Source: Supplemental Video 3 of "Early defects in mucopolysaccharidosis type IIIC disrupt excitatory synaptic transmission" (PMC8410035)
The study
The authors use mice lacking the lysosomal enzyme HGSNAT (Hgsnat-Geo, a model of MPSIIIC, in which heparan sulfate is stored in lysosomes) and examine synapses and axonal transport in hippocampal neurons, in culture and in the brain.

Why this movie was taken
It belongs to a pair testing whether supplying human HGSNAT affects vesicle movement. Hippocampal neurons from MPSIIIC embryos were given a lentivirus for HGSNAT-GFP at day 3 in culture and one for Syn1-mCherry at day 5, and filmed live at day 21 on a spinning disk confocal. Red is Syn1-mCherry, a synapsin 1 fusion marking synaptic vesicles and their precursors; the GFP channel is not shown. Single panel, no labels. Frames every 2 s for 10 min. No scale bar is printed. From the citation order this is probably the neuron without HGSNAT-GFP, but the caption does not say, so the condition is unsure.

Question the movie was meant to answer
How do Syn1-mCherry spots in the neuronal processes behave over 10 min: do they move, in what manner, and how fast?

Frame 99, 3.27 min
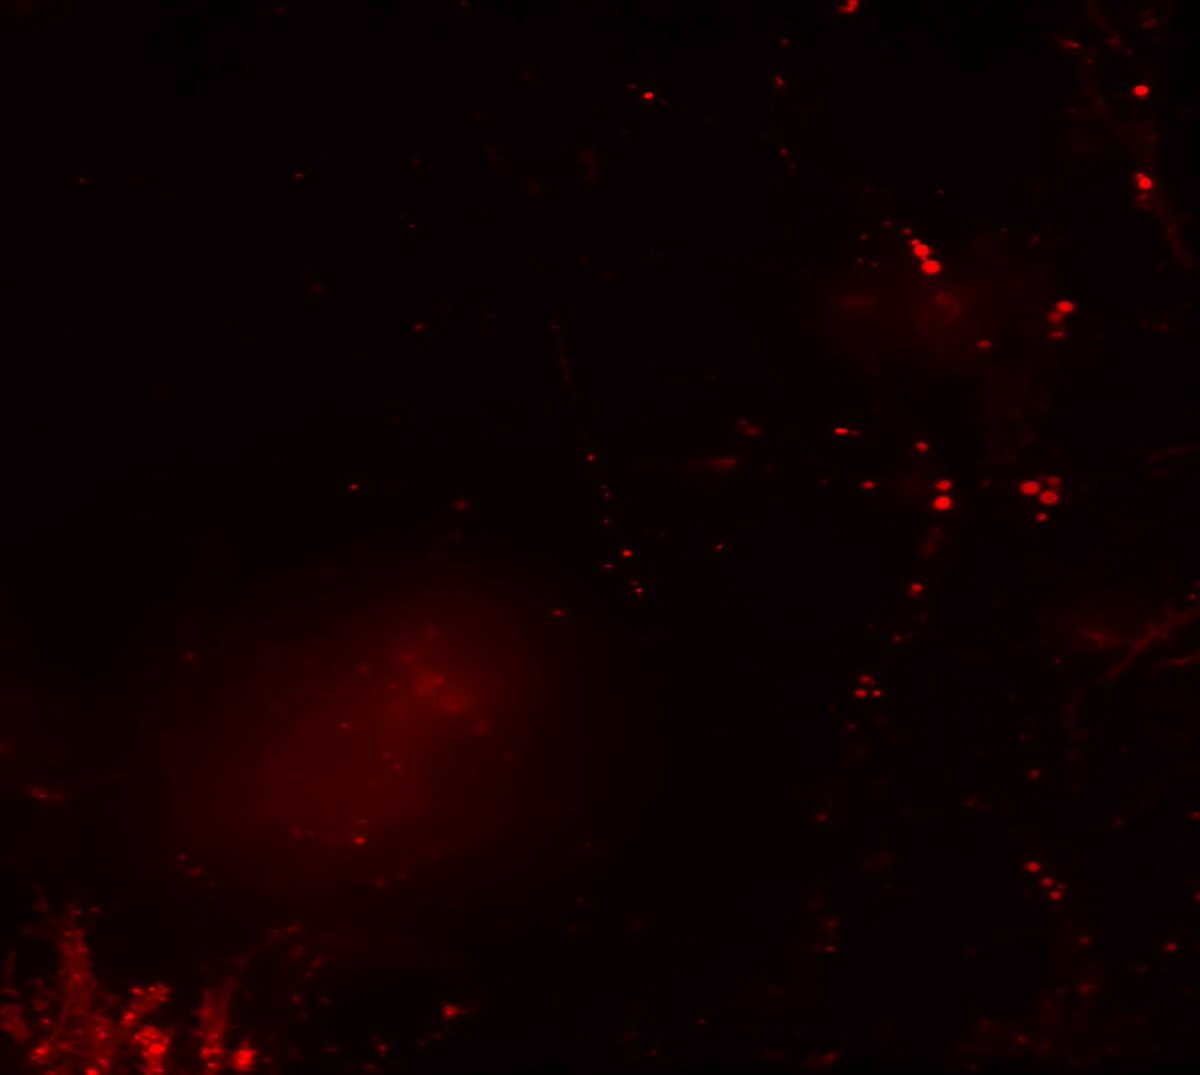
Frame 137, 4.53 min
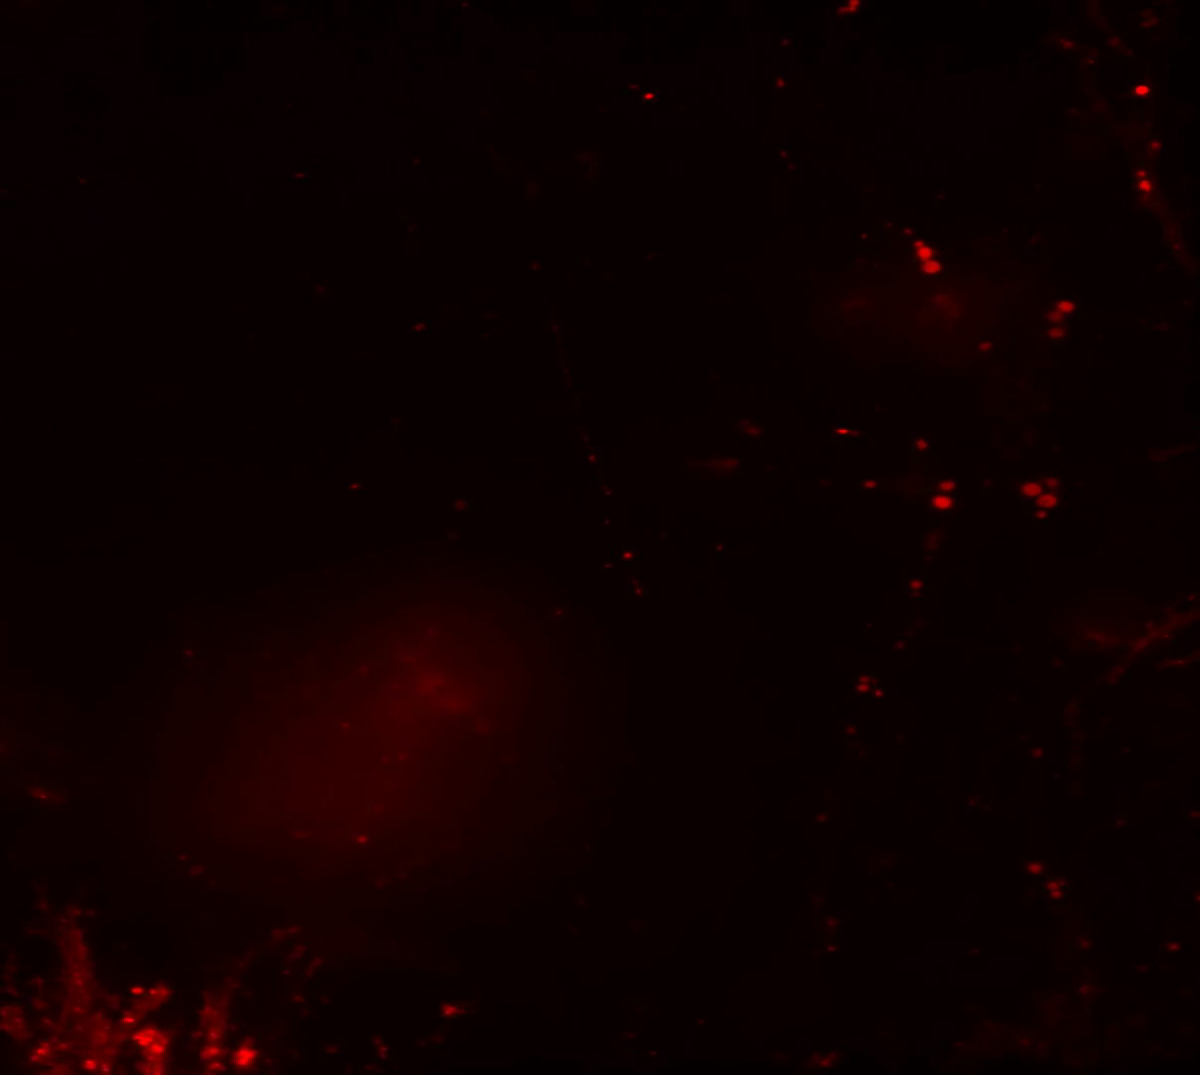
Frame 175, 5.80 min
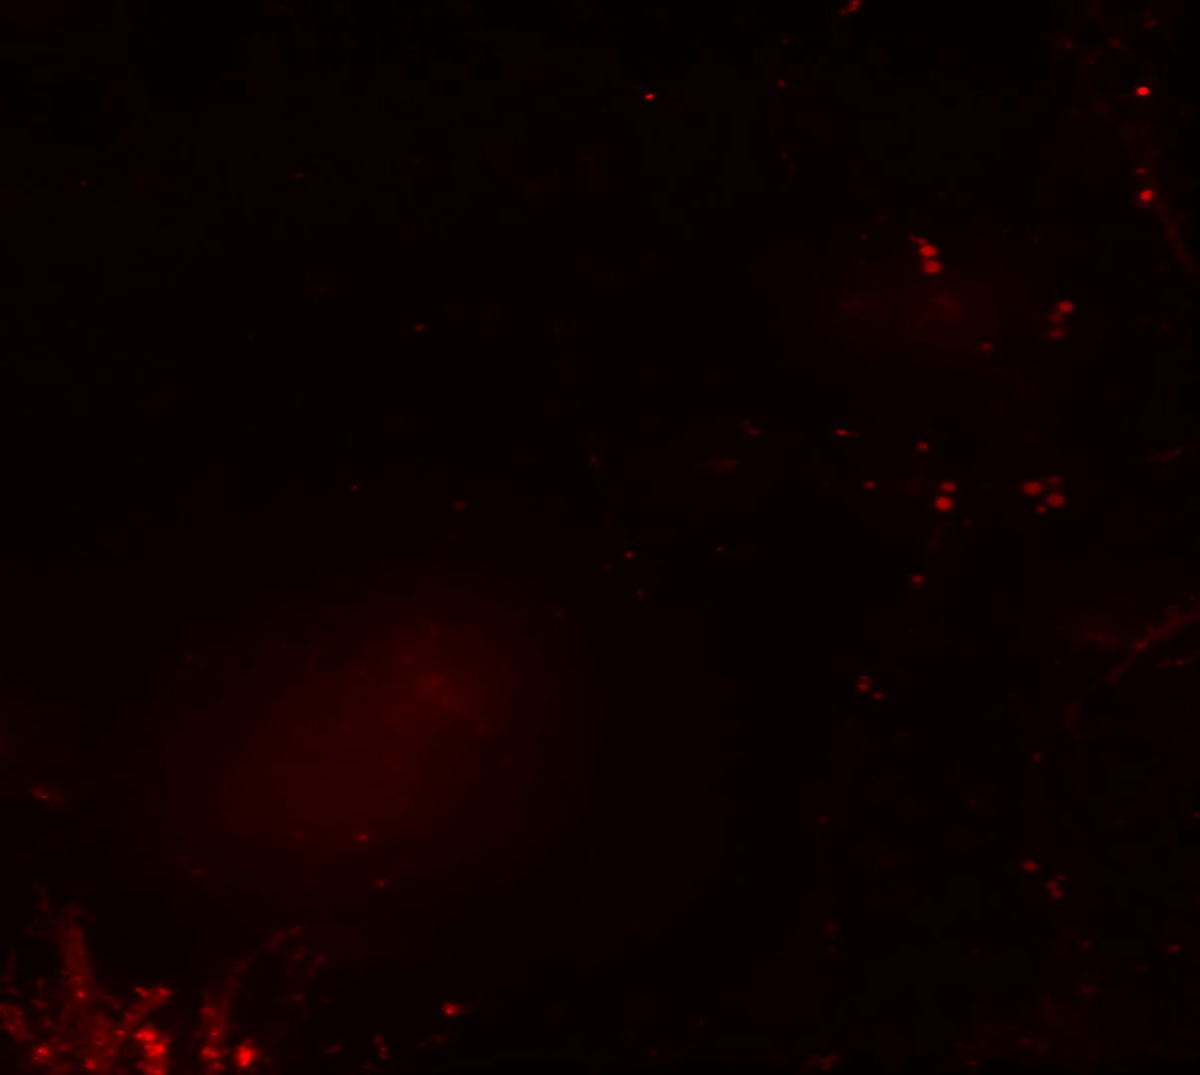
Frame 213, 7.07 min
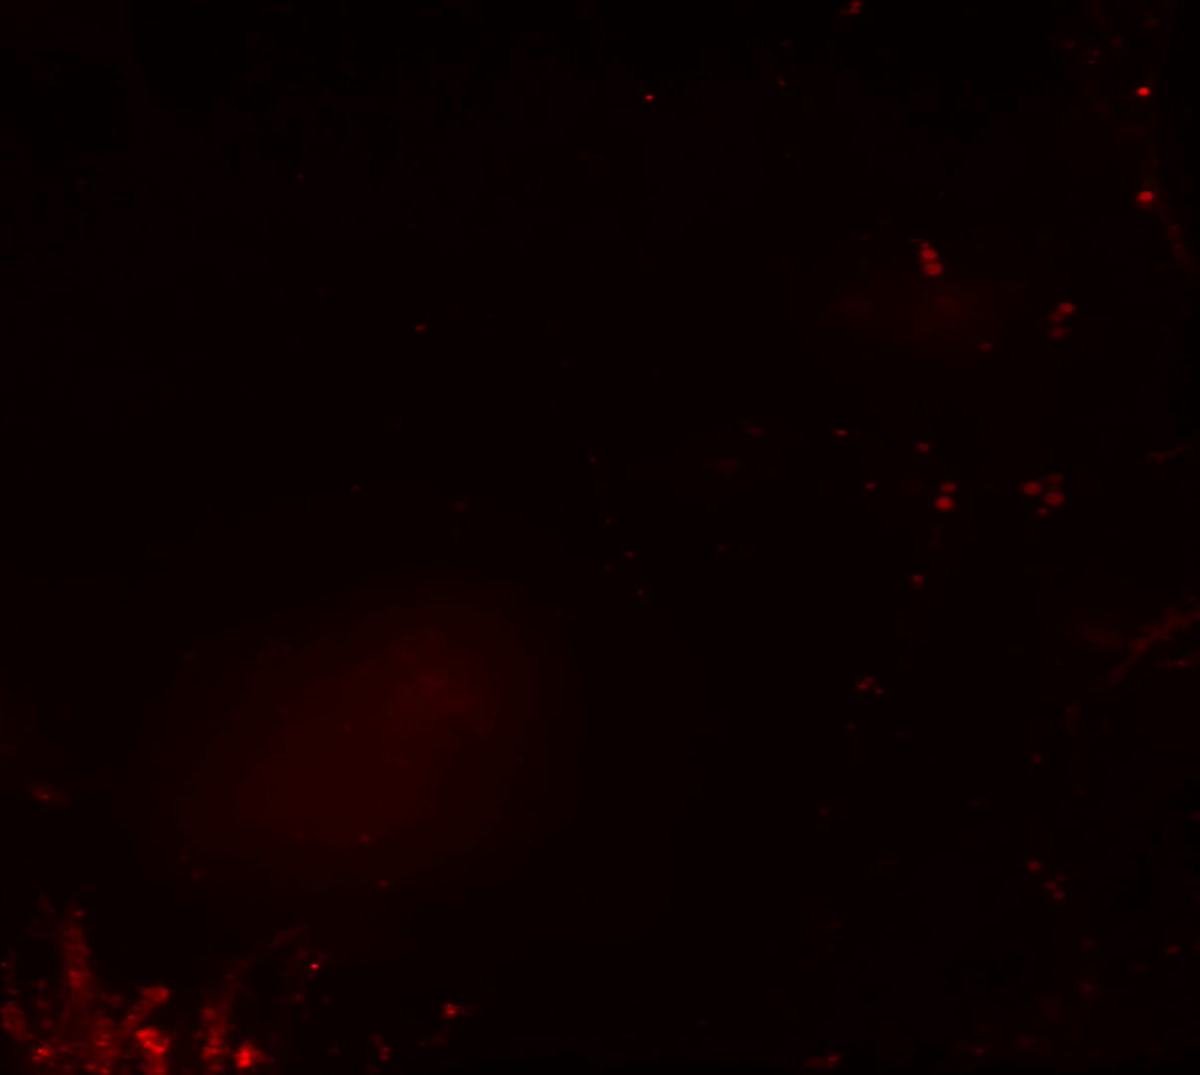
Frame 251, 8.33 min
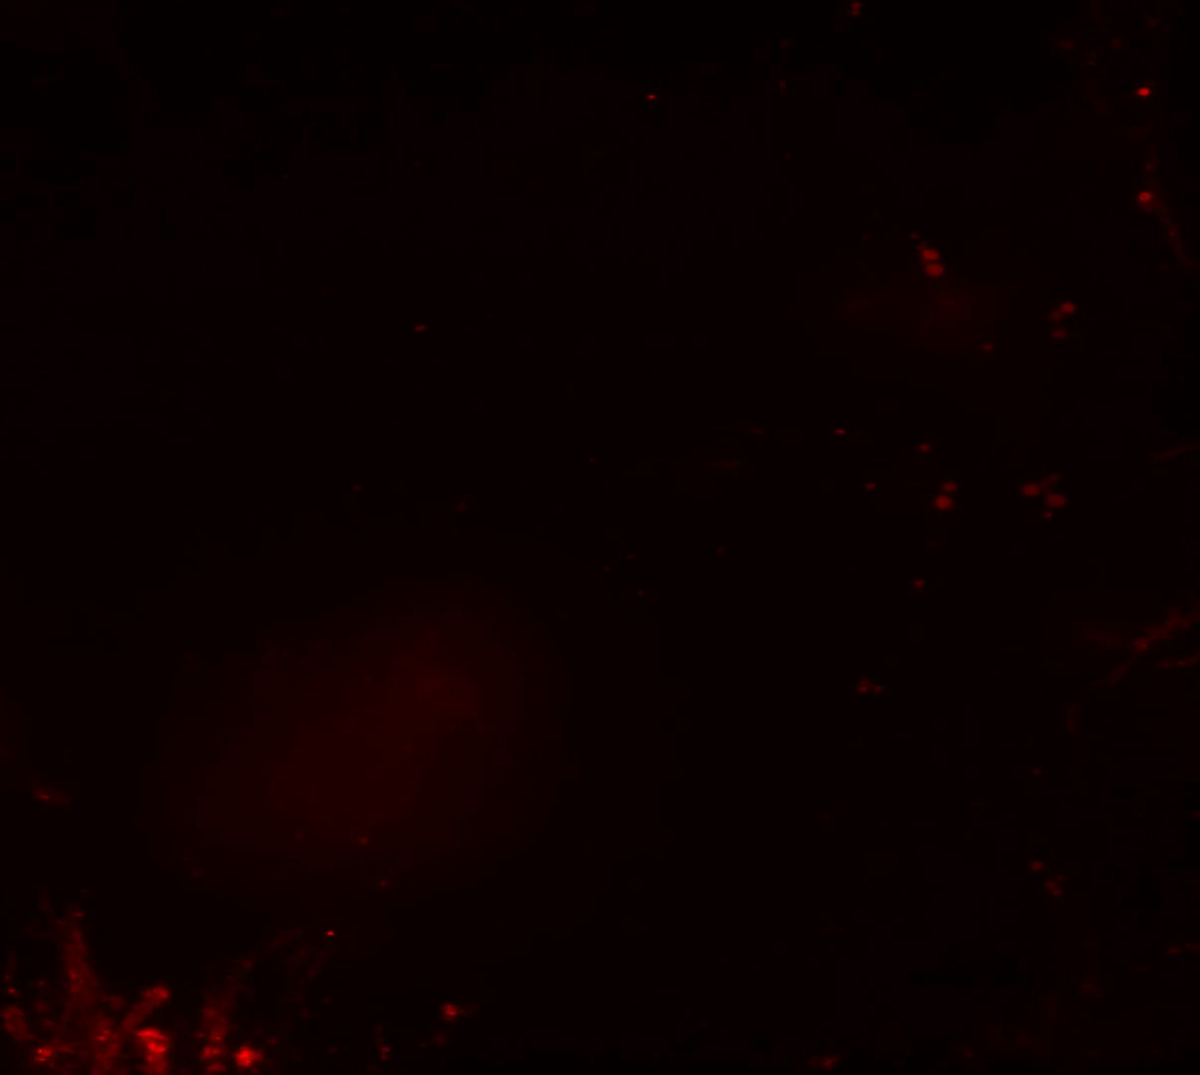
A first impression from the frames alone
Repeated fast one-way synapsin runs on an otherwise invisible axon. My frame-by-frame notes record a packet covering about four widths at 5.80-5.90 min. A second takes the same path in the same direction at 6.50-6.70 min, about eighteen widths in 12 s, the fastest cargo of the movie. Straight, same-direction repeats are expected of motors on microtubules. A track that carries fast cargo but holds almost no resting synapsin suggests (inference) that the anchored, visible boutons are a biased sample, and that the most mobile traffic is on thin axons that spot counts would miss. The contact sheets are too sparse to show the runs again.

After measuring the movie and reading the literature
One-way vesicle runs along a faded axon
In one movie of mouse neurons with a lysosomal storage disease, two small synapsin-tagged packets ran the same way along one long, faint nerve fibre, which looked empty at least partly because its own signal had bleached away.

Not tested, because one unlabelled channel cannot: axon polarity, motor, cargo identity, and whether dim axons carry more traffic than bright ones. The claim that this is the fastest cargo was tried and not established.

Synapsin rides on vesicle carriers and also rests in boutons. The first reader saw two runs in apparently empty space in this MPSIIIC movie and proposed a synapsin-poor axon with mobile cargo. Both runs (2 of 2) are in the pixels: packets move leftward along one path at frames 175-178 and 196-202, the second covering about 126 px in 12 s.

The second run is part of a longer journey, 627 px in 58 s. In a space-time line test it scored 24.0, above all 40 time-rolled nulls (maximum 22.1). The long form of the first run scored 20.0, just below the 95th percentile of 20.3, so its early part is only plausible. Later partial passes are within the null, and so is the best rightward line. The path was drawn from the flashes, which favours it. Early in the movie another spot on the path crept right, so strict one-way traffic is not shown.

The path was not always invisible. Its four visible stretches measured 4.4-7.0 at frame 6, against 0.0-0.6 beside them, and 0.2-0.7 by frame 165. Bleaching explains that loss. It does not explain three gaps that were near zero from the start; these could lie outside the 2 um stack or be poor in synapsin.

On hand-picked fibres, 2 of 3 other movies have directed runs above the null: Video 1, including a faint axon with two same-direction runs, and Video 2. Video 4 does not pass.

Figure 10E shows this field as the one without HGSNAT-GFP and boxes a brighter neighbouring axon. Its panel is stretched, so its scale bar gives only approximate speeds, 0.5-0.65 um/s by x and up to 0.9 by y, inside the MPSIIIC range plotted. The paper says most, not all, vesicles were stationary or wiggling. Figure 7 shows no transport.

Bleaching to expose faint moving synaptic carriers is an established method (PMC7478246), and biased VAMP2 packets are known (PMC7578807). What remains is one axon in one untreated field with directed synapsin runs. That is a modest caution about choosing bright axons for kymographs, not evidence against the paper's comparison.

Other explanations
1. Floating debris. For: spots appear and vanish. Against: ordered movement along a curved path with fibre pieces visible early, with pauses. About 3%.
2. Unconnected flashes or compression noise. For: block-shaped weak hits (frames 170-171, 225, 282-284, 292), a whole-frame jump at 198-199, long run 1 and partial passes not above the null. Against: compact bright spots in order in both named runs; run 2 above all nulls. About 3% for the two named runs, about 40% for the long form of run 1, about 60% for the partial passes.
3. Truly synapsin-poor axon, as the reader inferred. For: three gaps were near zero from the start, where bleaching cannot be the cause. Against: all four visible stretches began with clear signal and lost most of it. Gaps may lie outside the 5 planes of 0.4 um, untested. About 15-20% as the main cause.
4. Cargo is an autophagosome or lysosome holding mCherry. For: mCherry resists lysosomes and one-way runs fit such organelles (established knowledge). Against: the paper found Syn1-GFP granules without LAMP2 or LC3, though not these packets. No marker here. About 25%, compatible with the main explanation.

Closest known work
Nearest: PMC7478246 (passages opened). Hippocampal axons were bleached on purpose, on a spinning disk, to show faint fast synaptic vesicle protein carriers otherwise missed; anterograde averages 1.8-2.3 um/s. Same: bleaching static signal reveals dim moving cargo. Differs: membrane vesicle proteins, wild-type and BORC-deficient neurons, known polarity.
PMC7578807 (passages opened): VAMP2 packets are directionally biased and microtubule-dependent, with speed modes 0.35 and 1.08 um/s. Differs in marker and genotype.
PMC8410035 (source, passages and Figures 7 and 10 opened): one-way Syn1 runs in WT and rescued neurons, rarer in MPSIIIC.
PMC6861006 and PMC10593750: search abstracts only, not opened.
Left as new: only that at least one dim axon in this untreated MPSIIIC field shows directed synapsin runs, one of them traceable for about 600 px.

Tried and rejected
Shifted-path control: 28.0 on the path, 8.0-11.8 on paths 22 px away, then the script stopped on an indexing error. First null of 12 (13.6-18.1) was replaced by 40 copies, maximum 22.1, which weakened run 1. Raw hit count on and off path (155 against 28-102) dropped: stationary flicker dominates. The whole-field speed ranking failed on crowded spots. The line test on the paper's boxed axon returned almost nothing (4.9 or less), but it discards columns with frequent signal and had no positive control there, so it is not evidence that cargo is absent; by eye its kymograph shows mainly stationary or drifting spots.

